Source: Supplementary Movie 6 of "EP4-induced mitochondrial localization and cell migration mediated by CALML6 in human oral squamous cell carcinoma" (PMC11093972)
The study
The authors use cultured human oral cancer cells (HSC-3) to test whether the prostaglandin E2 receptor EP4 and calcium-related signalling play a part in cell migration.

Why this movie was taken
It is a scratch wound assay testing the kinase CaMKK2. A confluent HSC-3 monolayer was scratched with a 1000 µl pipette tip, washed and filmed in bright field; there are no fluorescent markers. Four panels, left to right: control shRNA (sh CTRL); control shRNA plus the EP4 agonist ONO-AE1-437 (1 µM); CaMKK2 knockdown (sh CaMKK2); CaMKK2 knockdown plus the agonist. The central strip is the scratch, with cells on both sides. The last panel is darker; no reason is given. The methods compare images at 0 and 10 h, but the movie has no clock, stated frame interval or scale bar.

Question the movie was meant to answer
How does the scratch change over time in each panel, and does this differ with the agonist, the knockdown or both?

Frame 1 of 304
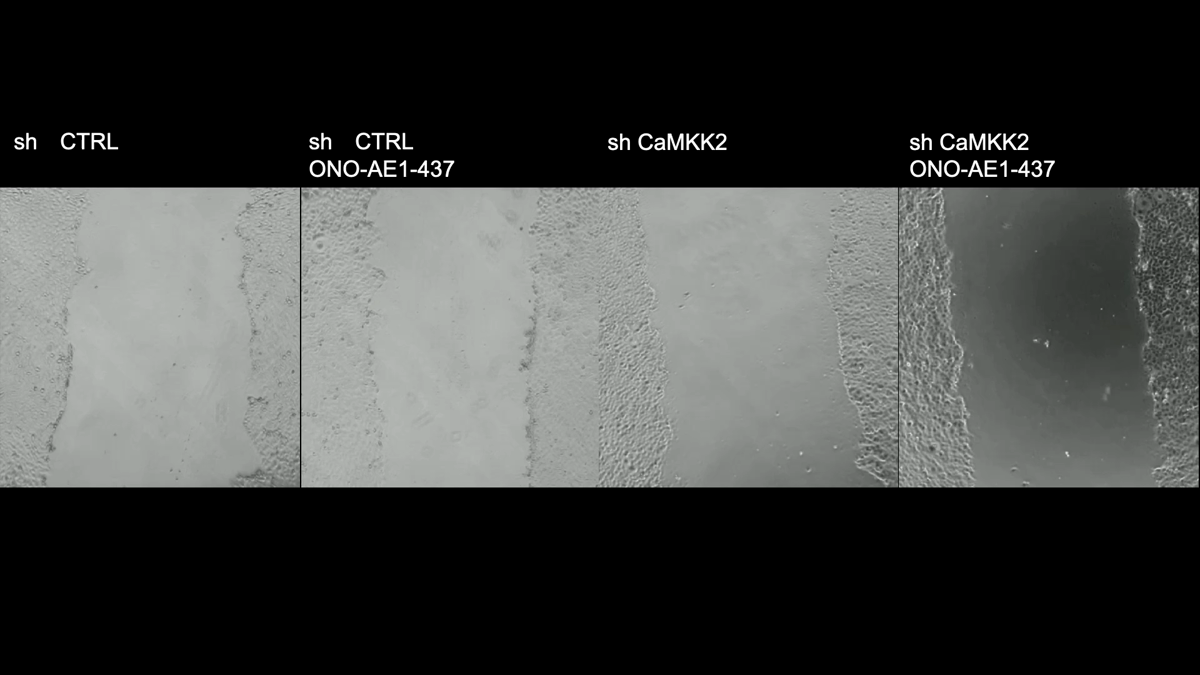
These HSC-3 cells, an invasive oral carcinoma line of epithelial origin, have just lost their neighbours along one strip. In epithelial sheets generally, a free edge prompts border cells to polarise, push out actin-driven lamellipodia, grip the substrate through integrins and pull on followers through cell-cell junctions; division can add cells, but over about 10 h migration usually dominates closure. EP4 is classically a Gs-coupled receptor that raises cAMP, and in some cells it also engages PI3K or calcium signalling. CaMKK2 is switched on by calcium-calmodulin and phosphorylates AMPK, CaMKI and CaMKIV, which can influence the cytoskeleton and energy supply. The experiment asks whether EP4 activation alters the sheet's advance, and whether that response needs CaMKK2.

At this point the sheets have barely responded. All four wounds are open and essentially free of cells, between packed monolayers with ragged margins. In the close-up of the knockdown-plus-agonist wound, small, crowded cells end abruptly at a bright, refractile rim, probably rounded or retracted damaged cells, with no broad lamellipodia resolved. The control-plus-agonist wound starts somewhat narrower than the others, so advance of each margin will be a fairer measure than remaining gap. Bright field cannot show knockdown efficiency, calcium or EP4 activity.

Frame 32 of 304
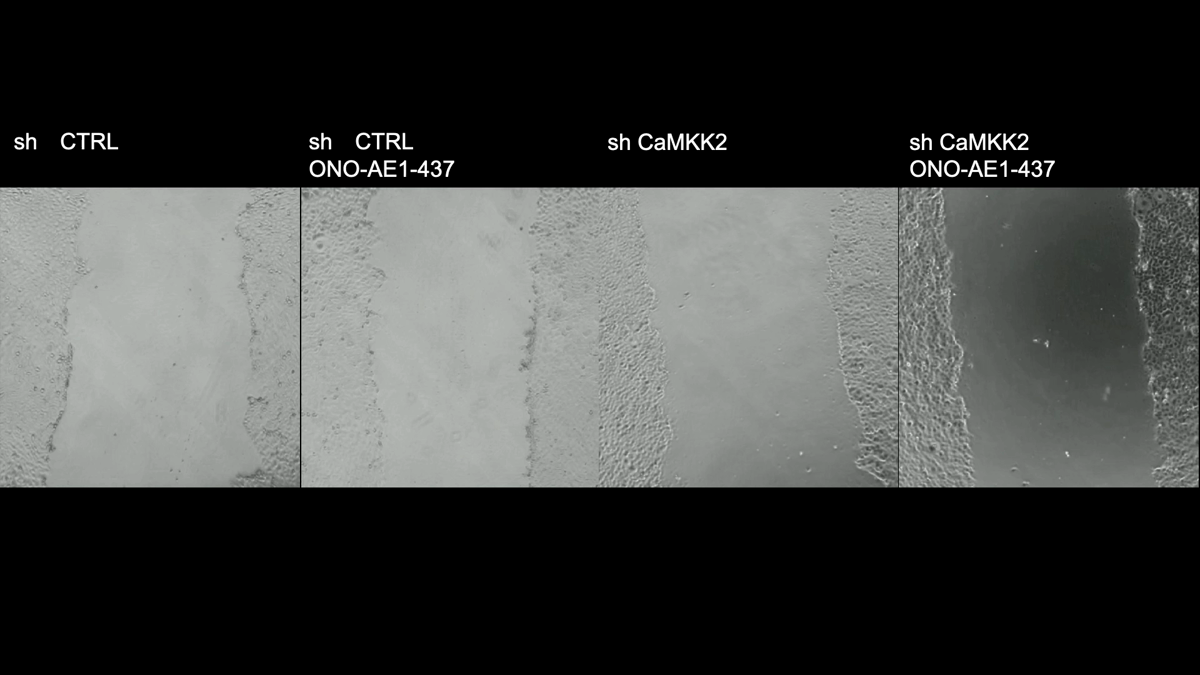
The four sheets have not measurably advanced: every margin keeps the same contour, no border cell has spread into the bare strip, and the individual cells and loose fragments in the knockdown-plus-agonist wound hold their positions. Neither EP4 agonist nor loss of CaMKK2 has produced a visible difference yet.

This stillness probably says more about elapsed time than about the cells. Living epithelial cells usually ruffle and shuffle within minutes, even where a sheet makes no net progress, yet here the cells behind the margins also look unchanged. Either very little real time has passed, or the movie is holding or repeating its opening image; without a clock these cannot be separated. A lag while border cells recover and polarise is common after scratching, but this interval should not be read as evidence for one, nor as a failure to respond to the agonist. It serves as the starting line for measuring each margin's later advance.

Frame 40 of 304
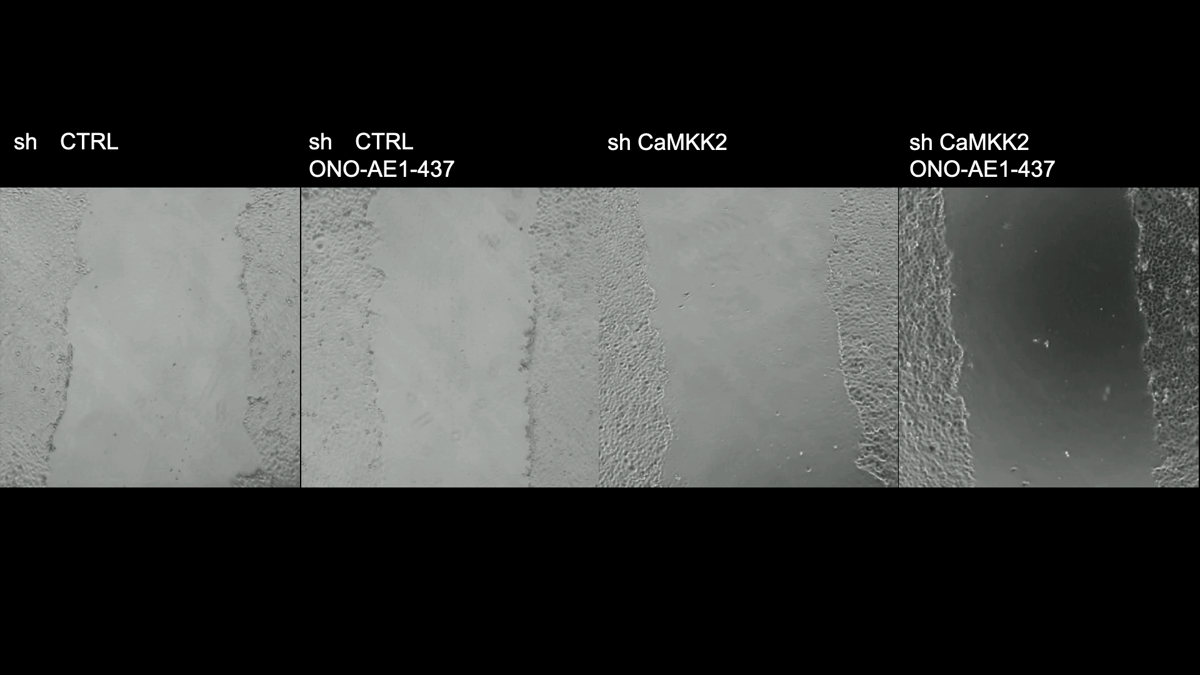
The four HSC-3 sheets still show no migration: the border cells keep the same outlines, none has spread into the bare strip, and in both knockdown wounds even the individual cells behind the margin and the loose fragments on the bare surface stay where they were. Neither agonist nor knockdown has separated the panels.

Loose fragments could stay put simply because they are stuck down, but cells in a living monolayer normally jostle and change shape within minutes. Their continued fixity, shared by all four cultures whatever their treatment, strengthens the view that little or no real time is passing here, probably because the opening image is being held. It therefore says nothing about how quickly EP4 signalling acts or whether CaMKK2 is needed.

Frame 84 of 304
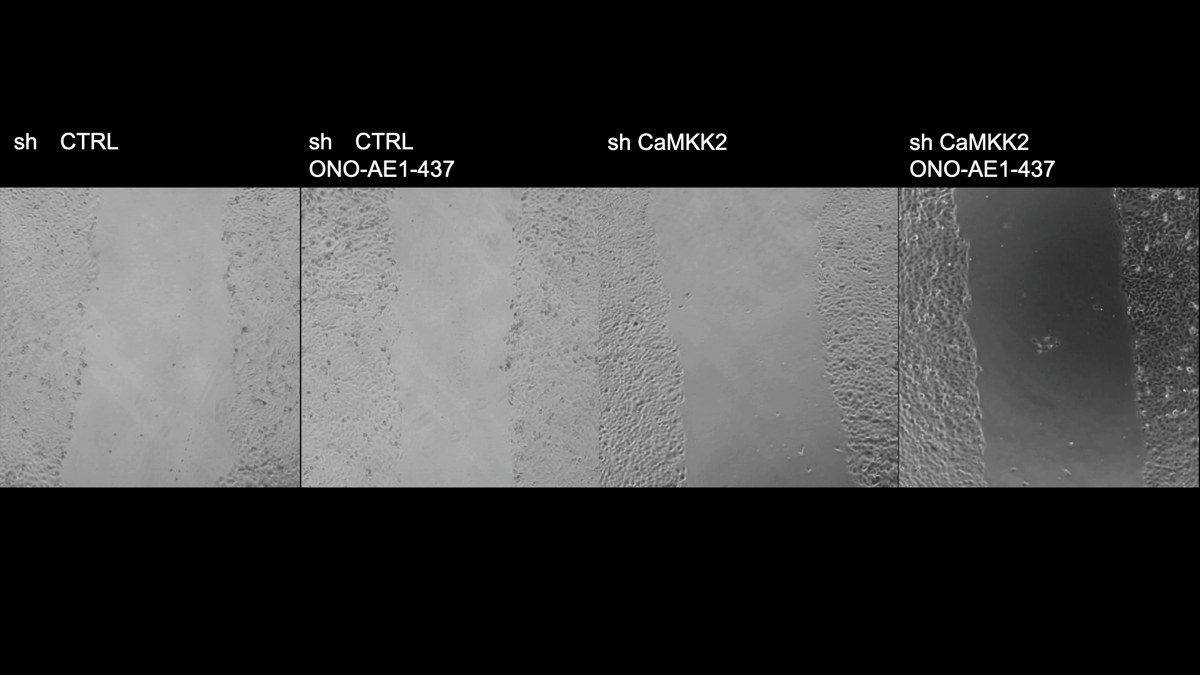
All four HSC-3 sheets are now migrating collectively: both margins of each wound have moved inward as continuous fronts, with no clear single-cell breakaway. Small specks on the substrate keep their places in the knockdown-plus-agonist wound while its border approaches them, so that advance is real. The bright rim there has thinned and the margins have smoothed, probably because damaged cells were shed or flattened and border cells spread and pulled followers along. Lamellipodia are not resolved.

Both knockdown sheets move, so strong CaMKK2 loss, if achieved, does not abolish migration. Advance per margin looks broadly similar in all panels. The agonist-treated control has the narrowest gap, but it started narrowest, so no EP4 effect is clear yet.

The sheets move in two abrupt steps separated by identical images, confirming that the earlier stillness was a held picture. The pair I called loose fragments has become a wider cluster, so it may be living cells spreading, or more material settling.

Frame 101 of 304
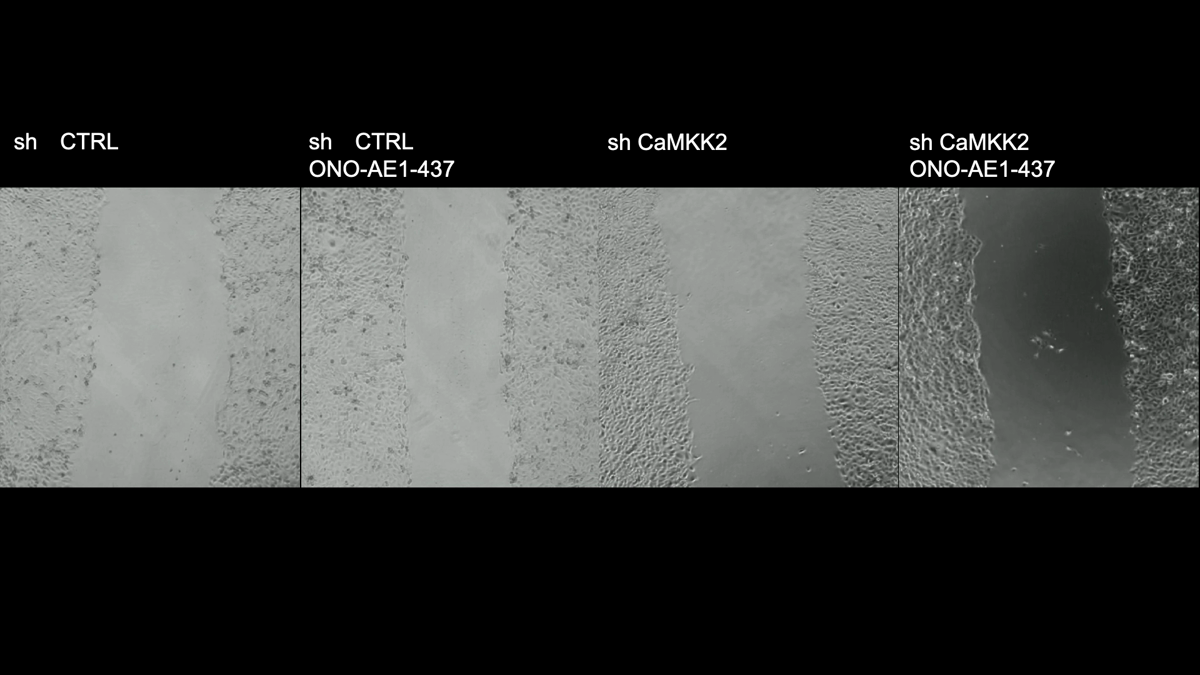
All four HSC-3 sheets keep closing their wounds collectively, in two further steps separated by held images. Both margins advance in every panel and the cells behind stay packed without holes, so followers are probably spreading or moving up while junctions hold the sheet together.

In the knockdown-plus-agonist culture the border is becoming uneven: some stretches bulge ahead of their neighbours and elongated bright cells lie just behind the edge. Local pulling by more active border cells could explain this, though no clear leader-cell lamellipodia are resolved.

The cluster on the bare surface loosens and its members change position, while specks beside it stay put. That favours living, motile cells left by the scratch over settled debris.

CaMKK2-knockdown cells advance about as far as controls with or without agonist, so no treatment difference is yet convincing; the agonist-treated control gap remains narrowest, partly from its head start.

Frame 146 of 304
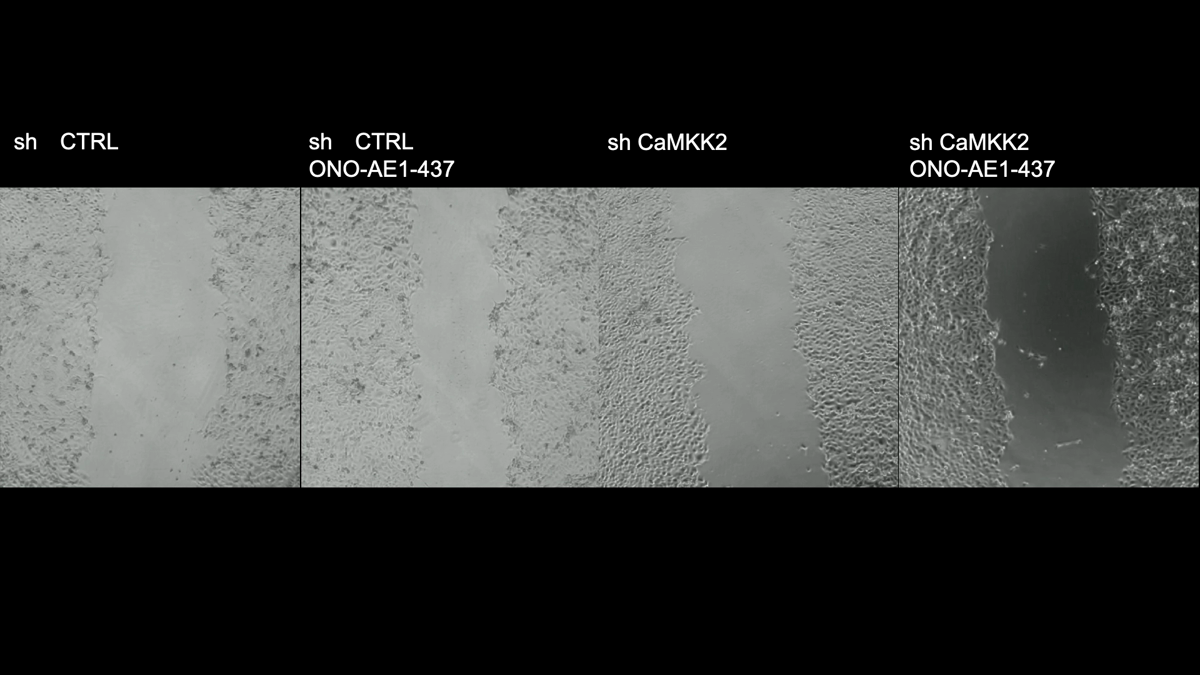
All four HSC-3 sheets keep migrating, and their progress now diverges, chiefly by knockdown. Over three further steps both CaMKK2-knockdown gaps shrink by about a fifth, covering roughly twice the distance of the untreated control and about one and a half times that of the agonist-treated control. Knockdown cells with and without agonist advance equally, so the agonist adds nothing visible there, and CaMKK2 loss has not slowed migration. The agonist-treated control gains somewhat more than the untreated control, a first weak hint of an EP4 effect. With one wound per condition, culture differences such as density could explain all of this.

In the knockdown-plus-agonist culture, lagging stretches of one border catch up with its bulges and reach a fixed speck that had lain just ahead. Tension through cell-cell junctions could coordinate this, though force is not visible. Round, bright-rimmed cells within the sheet may be dividing or detaching; no division can be followed.

The island in that wound compacts, then strings out and shifts toward one border while nearby specks stay put, strengthening the case for motile cells. Elsewhere on the bare strip isolated bright cells change place and shape, and by the end one, or a joined pair, is drawn out into a long thin spindle. Single cells cut off from the sheet can evidently spread and move too.

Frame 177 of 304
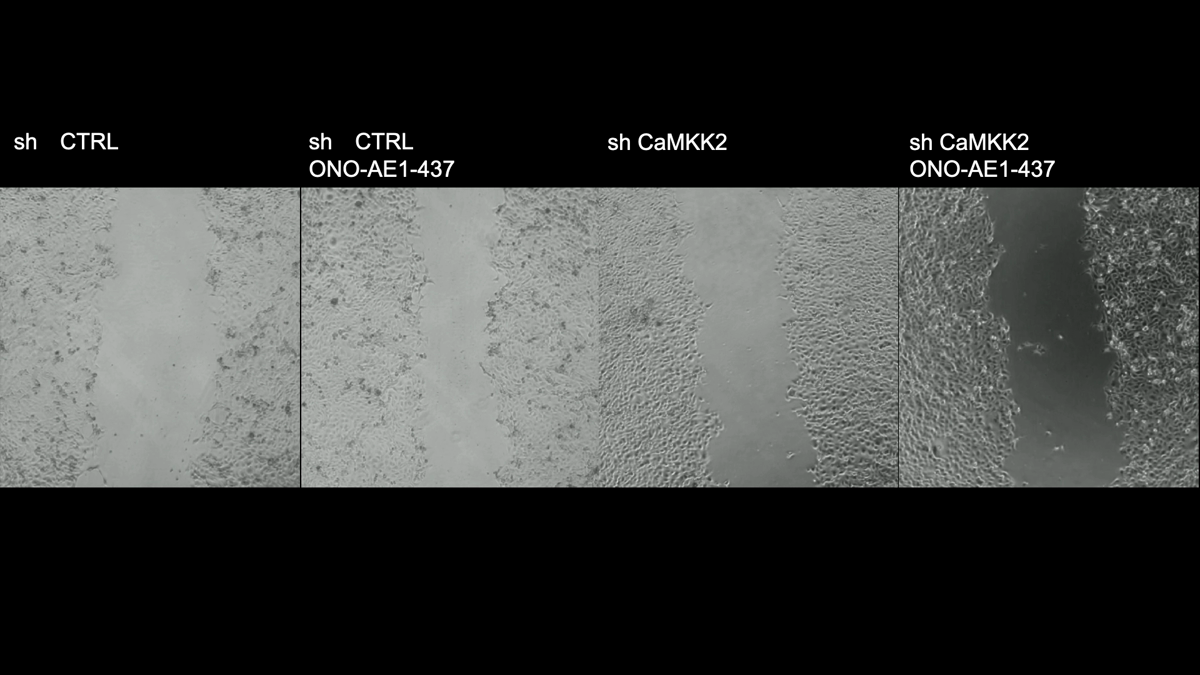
All four HSC-3 sheets advance again, in two steps. The two control wounds now narrow by about the same amount, with and without agonist, which weakens my hint that EP4 activation was speeding control cells. Both knockdown sheets again cover more ground than either control, knockdown alone the most. Migration therefore shows no visible need for CaMKK2, with or without agonist.

In the knockdown-plus-agonist culture, cells behind the border rearrange extensively but remain packed, consistent with followers shifting places while staying joined. A bright cell briefly sits just ahead of the front, then can no longer be told apart there; it may have been reabsorbed or detached.

The island stretches until it almost touches the opposite border, then shortens and draws back, still separate. Extension and retraction fit living cells probing and pulling on the substrate, so proximity to the sheet has not yet led to merging. The isolated cells elsewhere in the strip also shorten, turn and change shape without reaching a border.

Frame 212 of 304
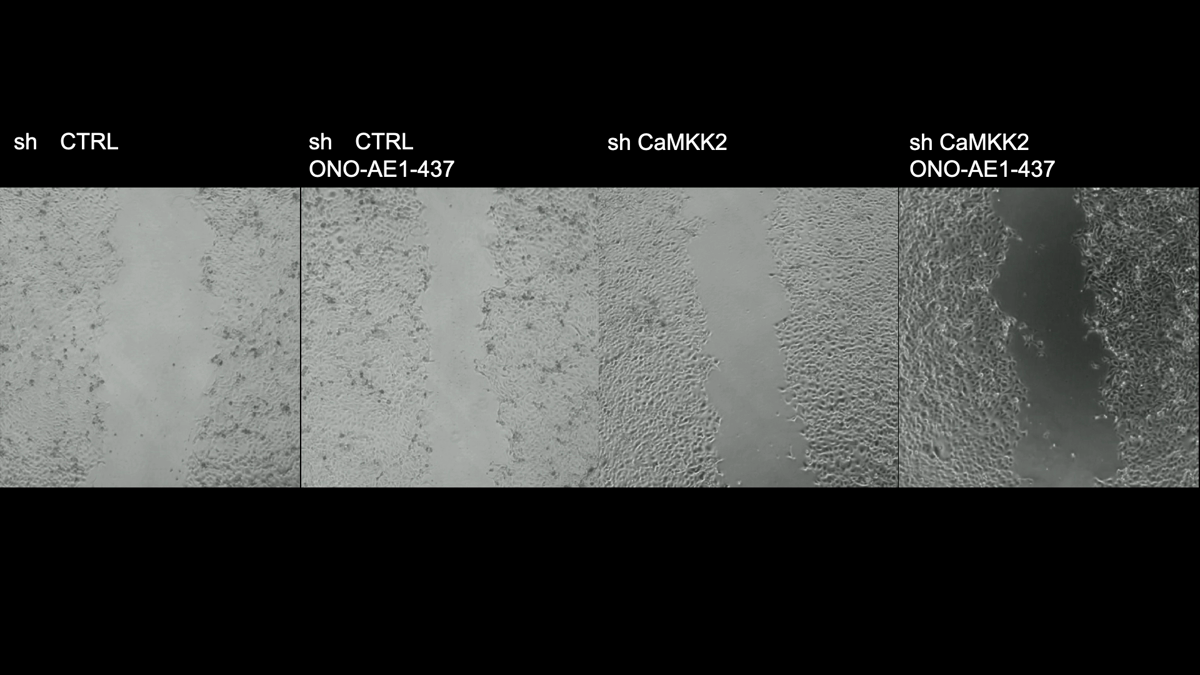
All four HSC-3 sheets keep closing their wounds, again in two steps. The untreated and agonist-treated controls narrow by equal amounts, so this interval gives no sign of an EP4 effect. Both knockdown sheets advance about half as far again as the controls and match each other, so reduced CaMKK2, if achieved, still does not hold migration back.

In the knockdown-plus-agonist culture, the fronts become more ragged. Individual border cells extend pointed processes into the bare strip, and a small cell or cell pair ends up just ahead of one front, apparently separated from it. This qualifies my earlier view of purely continuous fronts: junctions hold most of the sheet together, but a few edge cells may be loosening. Fewer bright, rounded cells remain behind that front, probably because they flattened or detached.

The island first spreads beside a small bright body, possibly another cell, then strings out toward the opposite border until it nearly meets a protruding border cell. Nearby specks stay fixed, so this is cell movement; merging is plausible but unresolved.

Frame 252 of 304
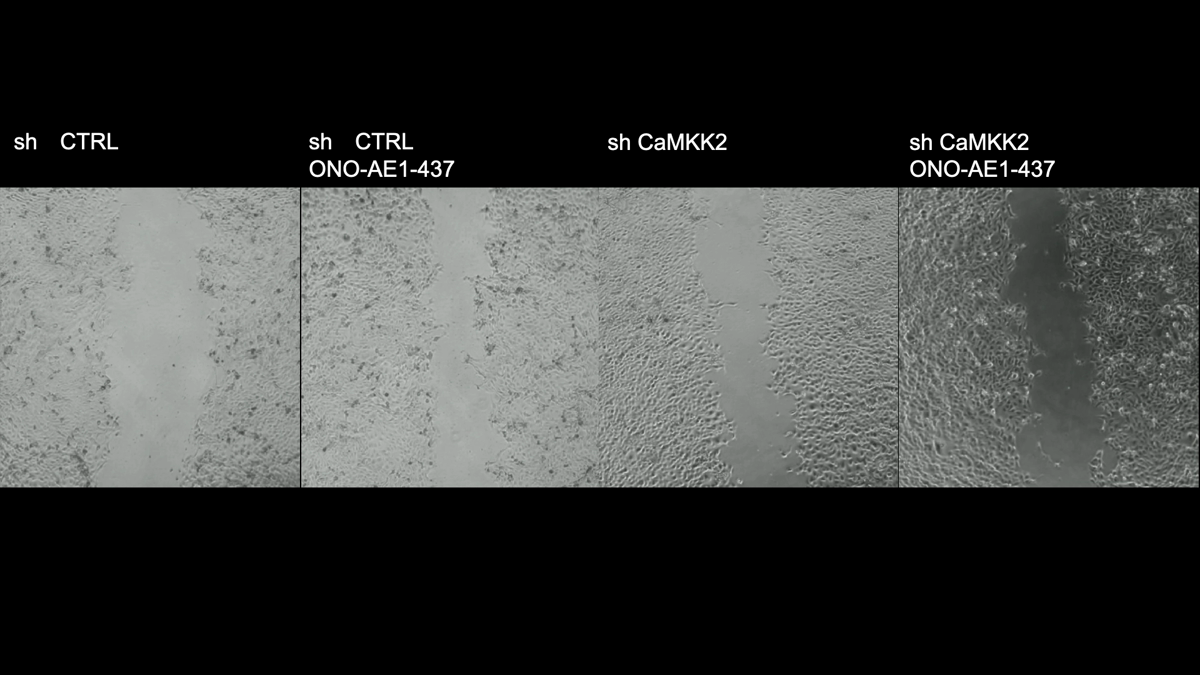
All four HSC-3 sheets migrate onward, in three steps this time. The untreated control advances least, the agonist-treated control slightly more, and both knockdown cultures most, at about twice the untreated control. The control pair therefore leans weakly toward faster closure with EP4 agonist, while knockdown cells move faster than controls and show no added gain from agonist. With one wound each, differences between cultures could still account for this.

In the knockdown-plus-agonist wound, the advancing border reaches the island: cells first arch around a small bare pocket, then the pocket shrinks to a sliver and the island becomes part of the front. Probably motile cells re-form contacts with the sheet, though junctions are unresolved. The small cell ahead of the opposite front is overtaken, but another stands just ahead by the end, so edge cells probably loosen and are recaptured repeatedly. A few isolated cells lower in the strip join end to end and part again, still outside both sheets.

Long pointed processes now also reach into the gap from border cells in knockdown alone and in the agonist-treated control. Probing at the edge is therefore not special to one treatment and coexists with a cohesive sheet of packed followers.

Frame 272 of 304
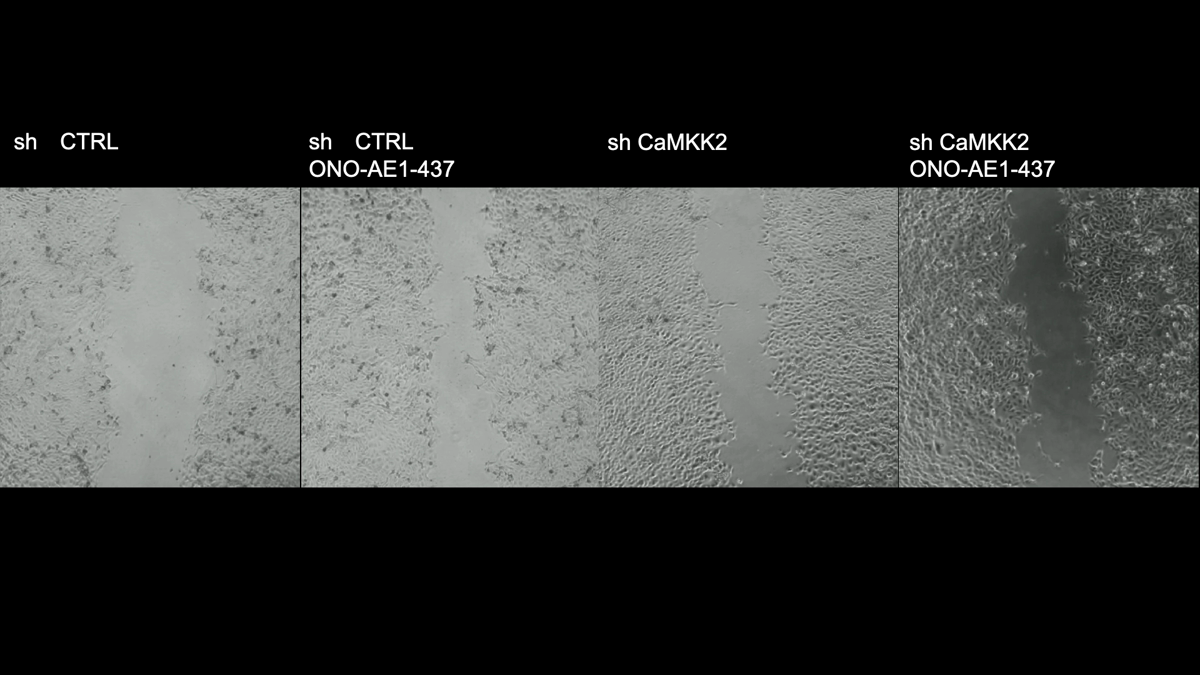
The HSC-3 sheets show no migration over this interval. In all four cultures the border cells keep the same outlines, and the packed followers hold their positions too. Living cells would normally jostle, so this is almost certainly another held image rather than a pause, arrest or completed response, and it adds no evidence about EP4 or CaMKK2.

All four wounds remain open. The untreated control has the widest gap and the agonist-treated control the narrowest, but that gap started narrower; the two knockdown wounds lie between them, almost equal. Measured as ground covered since the scratch, the order changes: both knockdown cultures have moved farthest, the agonist-treated control next and the untreated control least. The control pair fits a modest EP4-driven gain but cannot establish it from one wound each.

In the knockdown-plus-agonist culture, the small remnant of the bare pocket stays enclosed where the island joined the border, so the sheet has bridged around substrate it has not fully covered. A few isolated, stretched-out cells still lie in the strip, unconnected to either sheet.

